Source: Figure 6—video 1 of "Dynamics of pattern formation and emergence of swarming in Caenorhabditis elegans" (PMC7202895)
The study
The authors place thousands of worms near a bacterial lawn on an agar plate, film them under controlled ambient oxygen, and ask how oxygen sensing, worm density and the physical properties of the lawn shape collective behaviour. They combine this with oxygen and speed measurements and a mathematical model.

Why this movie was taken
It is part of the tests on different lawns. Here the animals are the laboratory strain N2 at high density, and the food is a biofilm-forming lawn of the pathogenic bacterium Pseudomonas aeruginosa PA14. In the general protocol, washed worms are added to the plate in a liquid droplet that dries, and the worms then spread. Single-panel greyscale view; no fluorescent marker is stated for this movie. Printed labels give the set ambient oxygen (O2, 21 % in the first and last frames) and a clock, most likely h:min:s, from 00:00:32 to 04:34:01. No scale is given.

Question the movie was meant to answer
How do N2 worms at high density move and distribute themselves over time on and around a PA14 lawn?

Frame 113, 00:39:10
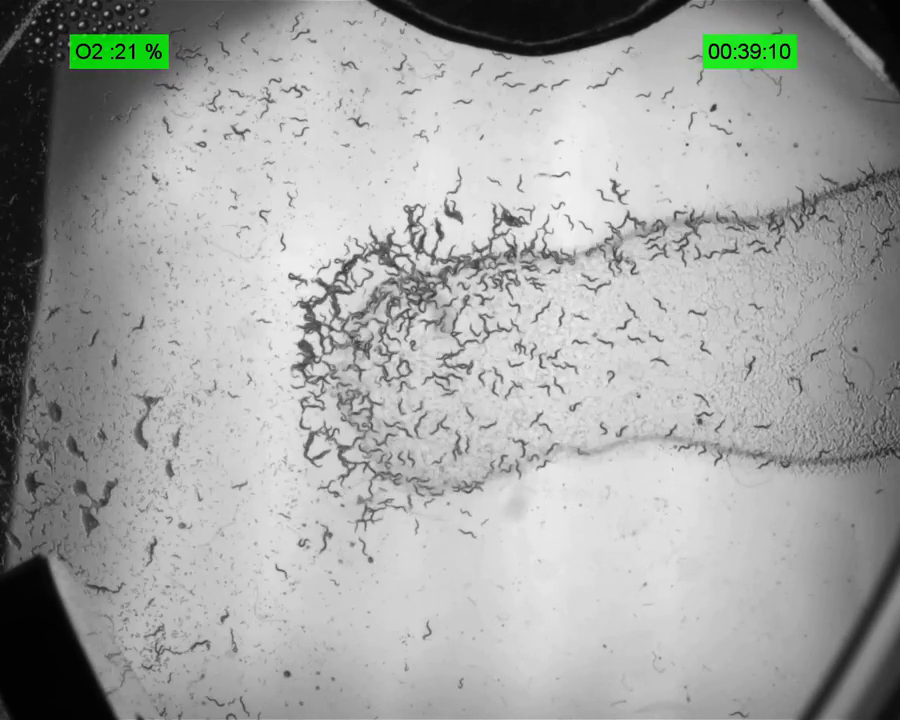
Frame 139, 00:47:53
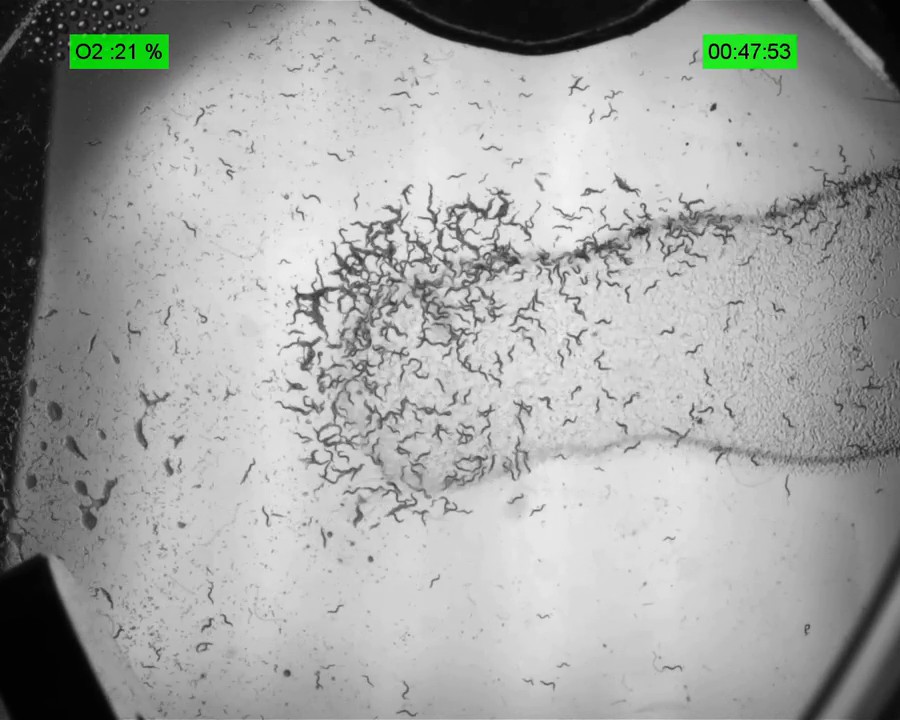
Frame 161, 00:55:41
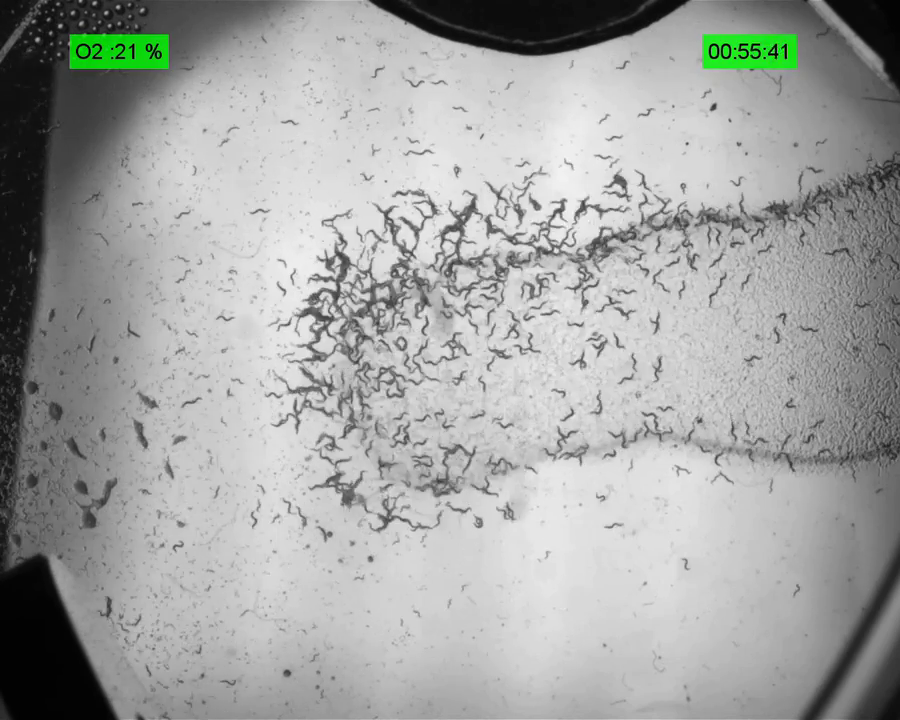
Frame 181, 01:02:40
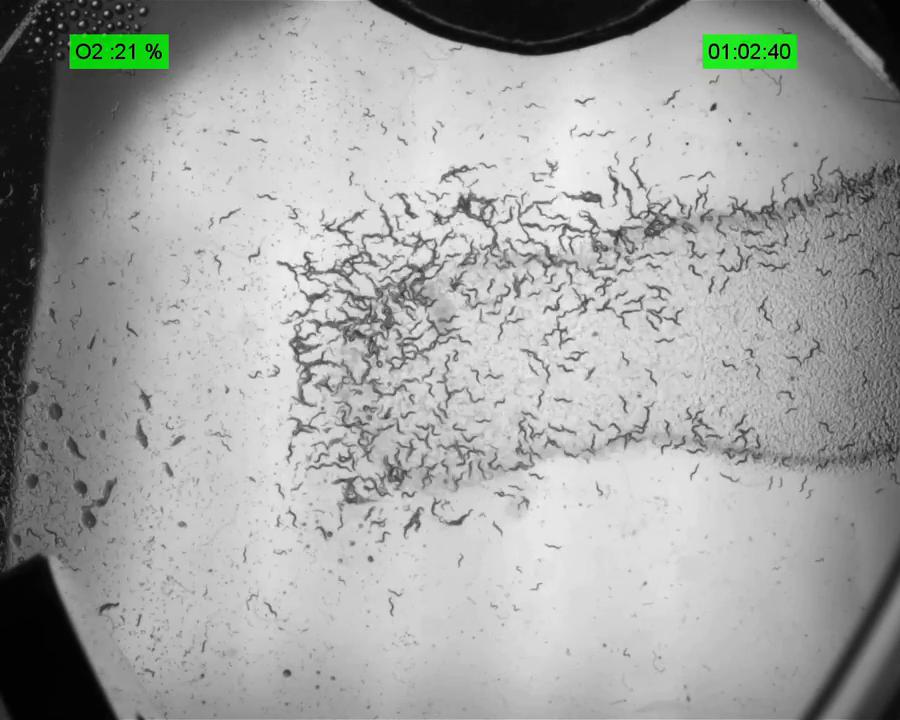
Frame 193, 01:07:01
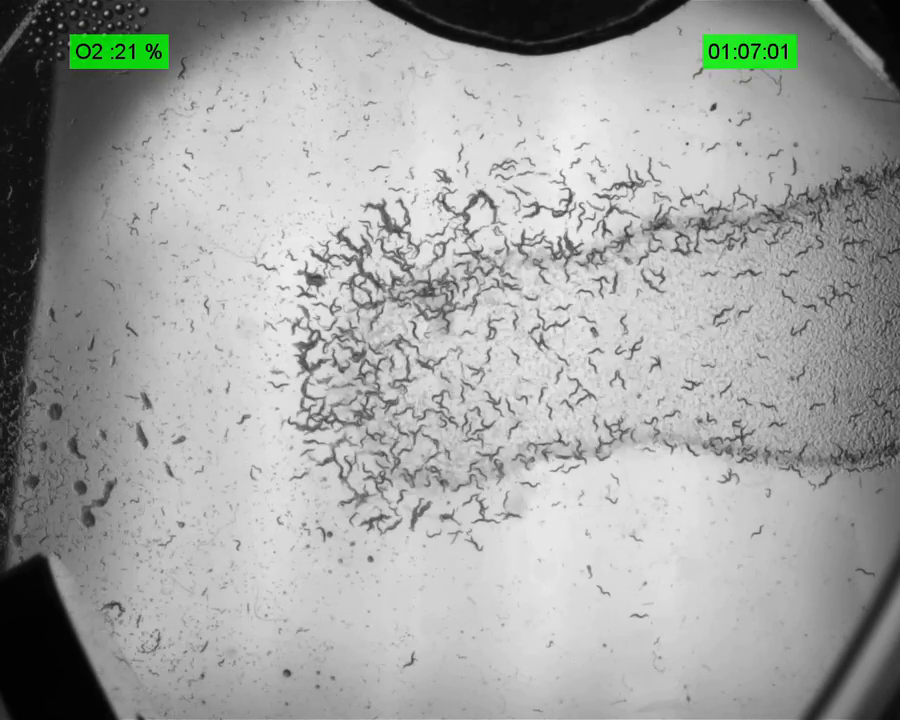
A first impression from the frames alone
N2 worms clump off the food but stay mostly single on it, in one population at constant set oxygen. Seen: from about 32 min worms outside the rim link into strands, knots, loops and later cords, while worms a body length or two away on the lawn stay mostly separate, even when the near end is crowded. Established: N2 are usually described as solitary feeders at 21 % oxygen, and their companion swarms on other food accumulate on the lawn. Inference: contact may be lawn-dependent. One untested idea is that PA14 surfactants (rhamnolipids) lower surface tension on the lawn and weaken capillary adhesion, which stays strong on plain wet agar. Alternatives are low local oxygen under the biofilm making clumping needless, matrix holding worms apart, or aversion-induced sociality in worms that have left the pathogen.

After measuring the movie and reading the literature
Worms clump beside pathogen lawn, not on it
In one movie, usually solitary laboratory worms bunch into cords in a narrow band just outside a bacterial biofilm more than they do on it, and the source paper already shows this and proposes, without testing it on this plate, that a thin layer of loose bacteria around the lawn is the reason.

Not tested here: the cause. The bacteria are unlabelled, oxygen on PA14 was not mapped, and neither surfactant nor paralysed worms were tried.

In this one movie, N2 worms join into strands and cords just outside the PA14 rim more than on the lawn. With tiles matched for local worm cover, the share of worm area in pieces larger than three animals is higher outside in 18 of 18 density-by-time bins, for example 0.67 against 0.25 at intermediate cover in frames 94-250. Nine of nine threshold checks agree. Bundling agrees in 17 of 18 bins; the densest late bin reverses, where a cord lies along the near-end rim and the lawn texture is dark. At the highest cover the connected-piece difference almost disappears. The camera does not drift.

Being off food does not by itself explain the excess at low cover: sparse agar more than 100 px from the rim gives 0.01-0.04, well below the halo. At higher cover the comparison does not favour this reading. Early plain agar beside the drying droplet gives 0.46 and 0.73 in 25 tiles, and 13 later tiles give about 0.4. Crowded worms thus link without a lawn, and strands are also visible outside the B. subtilis lawn. Surface tension, known to bind N2 bundles without food, remains a live contributor.

In the npr-1 movie on PA14, clumps appear across the lawn after oxygen rises to 21% and mostly fade there, while halo and rim networks persist. Worms can clump on PA14 but do not sustain it. Patches beyond the halo occur in the first frames, at 1% oxygen.

The source paper reports the N2 clusters as the striking feature of this movie, circles them in Figure 6b, and proposes a thin layer of loose bacteria that lowers local oxygen. A labelled sister lawn shows such a layer. One clip shows a worm gathering bacteria at the edge, another only a trench in the centre. More persistent halo occupancy fits slowing, but is not density-matched.

So the observation stands. The reader's broad idea, that contact depends on the lawn, is supported in this movie; the label 'bare agar' is doubtful given the sister plate, and the surfactant idea is untested. The authors' account is the most likely, about 65%. What is new is only the matched comparison from a single movie. Interest is low.

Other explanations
1. Surface tension binds worms on wet agar, and lawn surfactant or fluid weakens it. About 15%. For: early crowded plain agar has clump fractions 0.46-0.73; strands outside B. subtilis; N2 bundles bound by surface tension without food. Against: sparse far agar at matched coverage 0.01-0.04; npr-1 forms clumps on PA14 after the rise to 21% oxygen, thick cover 0 to 0.077, later 0.035. Not tested: surfactant itself, dead worms.
2. Low oxygen under the biofilm makes clumping needless. About 5%. No oxygen map; the paper's curve has N2 active on PA14 at 21%.
3. Matrix mechanically separates worms. About 5% alone; transient npr-1 clumps on the lawn count against it. Immobile cells in matrix belong to the preferred account.
4. Aversion-induced sociality. About 3%. The halo already exceeds the lawn at frames 60-94, about 21-32 min (0.85 vs 0.54, not density-matched), early for learned avoidance (established knowledge).
5. Density or segmentation alone. About 2%; 18 of 18 matched bins and 9 of 9 threshold checks go the other way.
Remaining 5%: mixtures or causes not listed.

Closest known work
PMC7202895 (source, opened): nearest; same movie, clusters and explanation. Left as new: only the density-matched lawn/halo/far numbers, from 1 movie.
PMC6379388 (opened, passages): N2 bundle networks on food-free agar, plastic and glass, bound by surface tension; no lawn boundary.
PMC13252393 (opened, passages): N2 and npr-1 off-food network in the droplet, then a wave on OP50; there the network drains onto food instead of persisting around it.
PMC6522220 and PMC4445038 (abstracts only): aggregation and swarming rules; starved L1 aggregation. Neither was checked for PA14.

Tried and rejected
Withdrawn on re-check: that far agar is decisive (it holds only at low coverage); that the pattern is absent in 2 of 2 other-food movies (Video 10 shows strands outside); that nothing thick ever lies beyond the npr-1 halo (true of measured frames 241-971, not of the first frames).
A combined robustness run returned no output and was redone in smaller parts. Skeleton length (median 18 px) underestimates worm length and was not used for scale. Individual speed was not tracked: about 42 s between decoded frames is too coarse. No film was visible outside the rim at the start; inconclusive. The npr-1 rim circle was placed by eye. No calls remained at re-check.

